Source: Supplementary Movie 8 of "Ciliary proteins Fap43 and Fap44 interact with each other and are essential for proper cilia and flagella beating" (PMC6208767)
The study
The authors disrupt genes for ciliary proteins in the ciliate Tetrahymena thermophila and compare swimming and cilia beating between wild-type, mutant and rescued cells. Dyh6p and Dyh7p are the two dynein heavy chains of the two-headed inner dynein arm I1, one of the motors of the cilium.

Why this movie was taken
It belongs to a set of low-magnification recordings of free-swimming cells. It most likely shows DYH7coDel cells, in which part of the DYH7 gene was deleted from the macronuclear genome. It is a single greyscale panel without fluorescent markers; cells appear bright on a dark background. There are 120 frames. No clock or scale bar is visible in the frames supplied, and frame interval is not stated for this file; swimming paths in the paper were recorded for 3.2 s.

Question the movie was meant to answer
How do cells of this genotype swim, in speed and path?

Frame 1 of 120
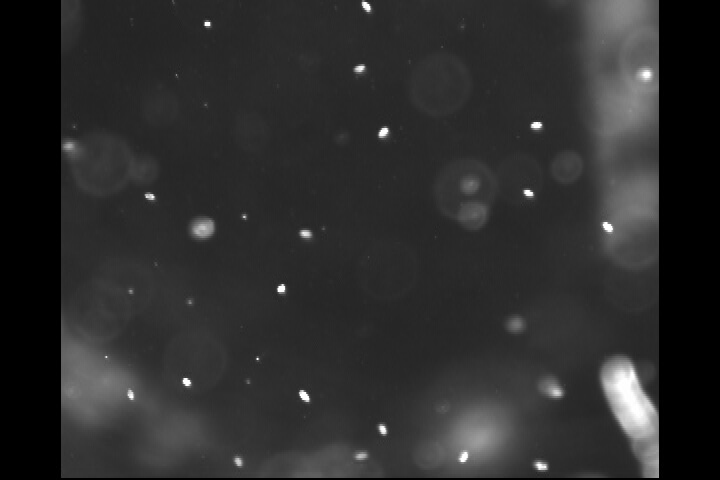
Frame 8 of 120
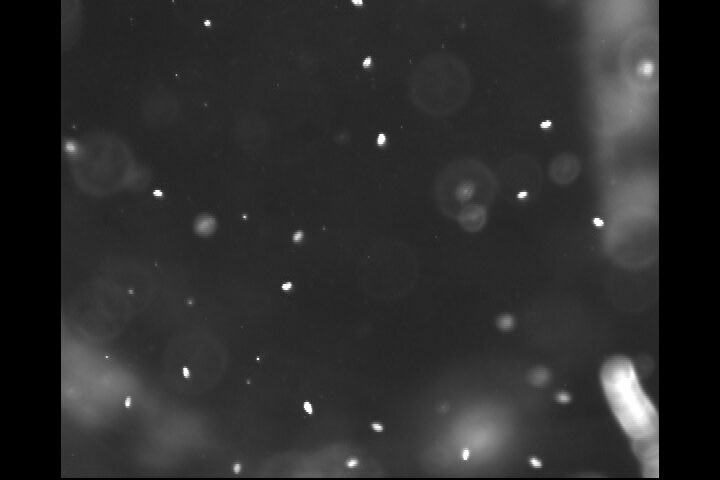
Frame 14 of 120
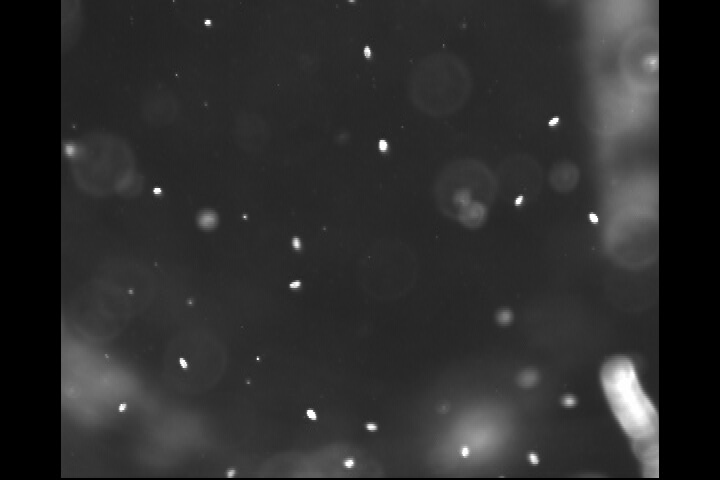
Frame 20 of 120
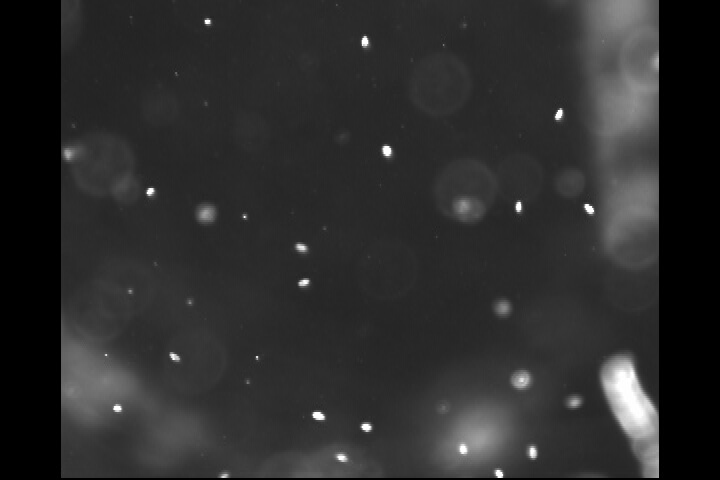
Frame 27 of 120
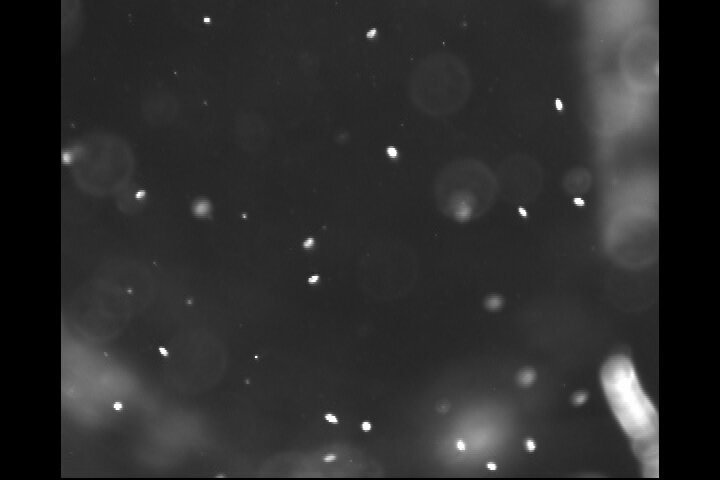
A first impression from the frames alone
At least four focused cells loop, all in the same sense. The summary counts two loopers. Following tracks through the sheets adds two. The cell that becomes the lower member of the parted pair goes down, right, up, left, down, right and up again, almost two turns. The cell below the centre goes left, hairpins to the right, then climbs, returns left, descends and goes right again, about one and a half turns, ending about one body length from its start. All four go anticlockwise in the image, although the direction of the second one's early hairpin is unclear. Near-wall hydrodynamics is known to give a rolling bacterial swimmer a fixed turning sense. Inference: these cells may be circling near one surface, with the sense set by their shared body chirality. Four is a small sample, so coincidence is possible.

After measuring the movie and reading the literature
Slow swimming ciliates circle mostly anticlockwise
In three films of slow-swimming Tetrahymena, probably three different cilia mutants, 10 of the 11 sharply focused cells that swam a nearly complete smooth circle turned anticlockwise in the image; why they do so was not tested.

First, what could not be tested: no film shows a wall, none was refocused on the opposite boundary, body roll could not be measured, and no wild-type film matches the mutants in speed and plane. So the cause below is inference.

Tetrahymena normally rolls as it swims and traces a right-handed helix, which looks like a wave in a flat image. Most focused cells in this movie, probably DYH7coDel, do this. A few swim rounded loops, and the first reader counted four, all anticlockwise.

Tracking confirms four cells with anticlockwise loops, with corrections. Two turn +906 and +611 degrees without turning back. The cell below the centre makes a clockwise hairpin before a 353-degree anticlockwise loop. The paired cell turns +256 degrees before its overlap and +179 after, but its identity through the overlap is inferred. Four of four alone is weak (p=0.125).

The other movies strengthen the bias. Counting only focused cells that turn at least 280 degrees in one direction, 10 of 11 are anticlockwise: 3 of 3 here, 3 of 3 in the likely DYH6coDel movie, 4 of 5 in the likely FAP43-KO movie. At 150 degrees or more it is 16 against 3. The clockwise circle is in focus and real. The likely wild-type, FAP44coDel and rescue movies have no near-full circle, and moderate turns in FAP44coDel lean clockwise, 4 against 1. The claim therefore covers three films, not this whole class of mutants. Fast wild-type cells also leave view sooner.

Are these helices seen end-on? For blurred winding cells this may be so. For the focused loopers it is less likely: blob area is nearly constant, the body looks elongated and lies along or near the path. One looper does share its period with a helical neighbour (46 and 47 frames), which counts for that rival. In the main movie loop rates overlap the estimated turning part of the helix; in the FAP43 movie the match is weaker. I favour flat circling with reduced rolling near a boundary, at about 55%. Cilia touching a wall are reported to almost stop in other ciliates. Glass and air-water surface cannot be told apart, though most loopers are not slowed as trapped cells are.

The paper reports distances and ciliary stroke, not turning sense; its path figure has one curl and several hooks. The nearest opened paper shows fixed helix handedness and altered paths after hitting glass. What remains is a counted turning bias. Refocusing on the opposite boundary should reverse it if a surface is the cause.

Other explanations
1. Helix seen end-on, 20% for the focused loops. For: T. thermophila has a fixed right-handed helix, so sense would follow swimming toward or away from the viewer; the 46-frame period of track 13 equals that of one helical neighbour (47 frames); several blurred cells wind while changing focus. Against: constant area and aspect of 1.4-1.65 in the loopers, body along the path; other neighbours mostly have 20-25-frame periods; FAP43 circles are slower and wider. A post-hoc check of focus change against sense over all windings of at least 300 deg fitted one rule in 12 of 17, not significant.

2. Cell-autonomous steering defect, no boundary, 20%. For: none in the likely wild type; the paper reports immotile or rotating cilia in mutants. Against: none in likely FAP44coDel; uneven random defects should not choose one sense.

3. Chance, selection or chamber flow, 5%. Against flow: helical neighbours and debris do not circle. Mirroring would change the named sense, not the bias.

Which boundary, within the best explanation: trapping at the air-water surface is possible, as later papers of this group film drops or open wells. Against: cells trapped there are strongly slowed, but main loopers move 1.1-1.4 px/frame (0.8 for track 21) against 1.1-1.7 for helical neighbours.

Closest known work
Nearest opened: PMC8531007 (passages). T. thermophila always swims on right-handed helices with right-handed roll, and some swim straight or move randomly after hitting the cover glass. Same: fixed chirality, altered path at a surface. Left as new: counted flat circling with a biased sense in slow, probably mutant, cells.

PMC3794946 (passages): T. thermophila trapped at the air-water surface moves in two dimensions, in focus and slowly; cites bacterial circles near solid walls. No turning sense in passages read.

PMC6284593 (passages): T. pyriformis and Paramecium slide on walls; cilia touching the wall almost stop. No circling in passages read.

PMC8622496 (passages): T. pyriformis at interfaces; no circling in passages read.

PMC7987202 (passages), PMC9776847 (passages): similar path assays in other cilia mutants; wavy or kinky paths in the first; no turning sense in passages read.

PMC4438609 (not opened, abstract): E. coli circles at surfaces with a sense that depends on the surface.

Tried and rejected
All-cell winding counts mix blurred helices and reversals with true circles and contain many CW values, so they were not used for the claim. The count of 13 CCW to 1 CW in a check was dropped as headline because it scales short tracks to 120 frames and two of the 13 only just pass at 300-308 deg; the stricter spans of a check are used. FFT of heading mostly returned the 68-frame window limit for loopers, so roll was not measured. Focus change versus sense: 12 of 17, not significant. Loop frequency between genotypes was not tested statistically, because plane, density and time in view may differ. In the five movies opened, each genotype has one movie.

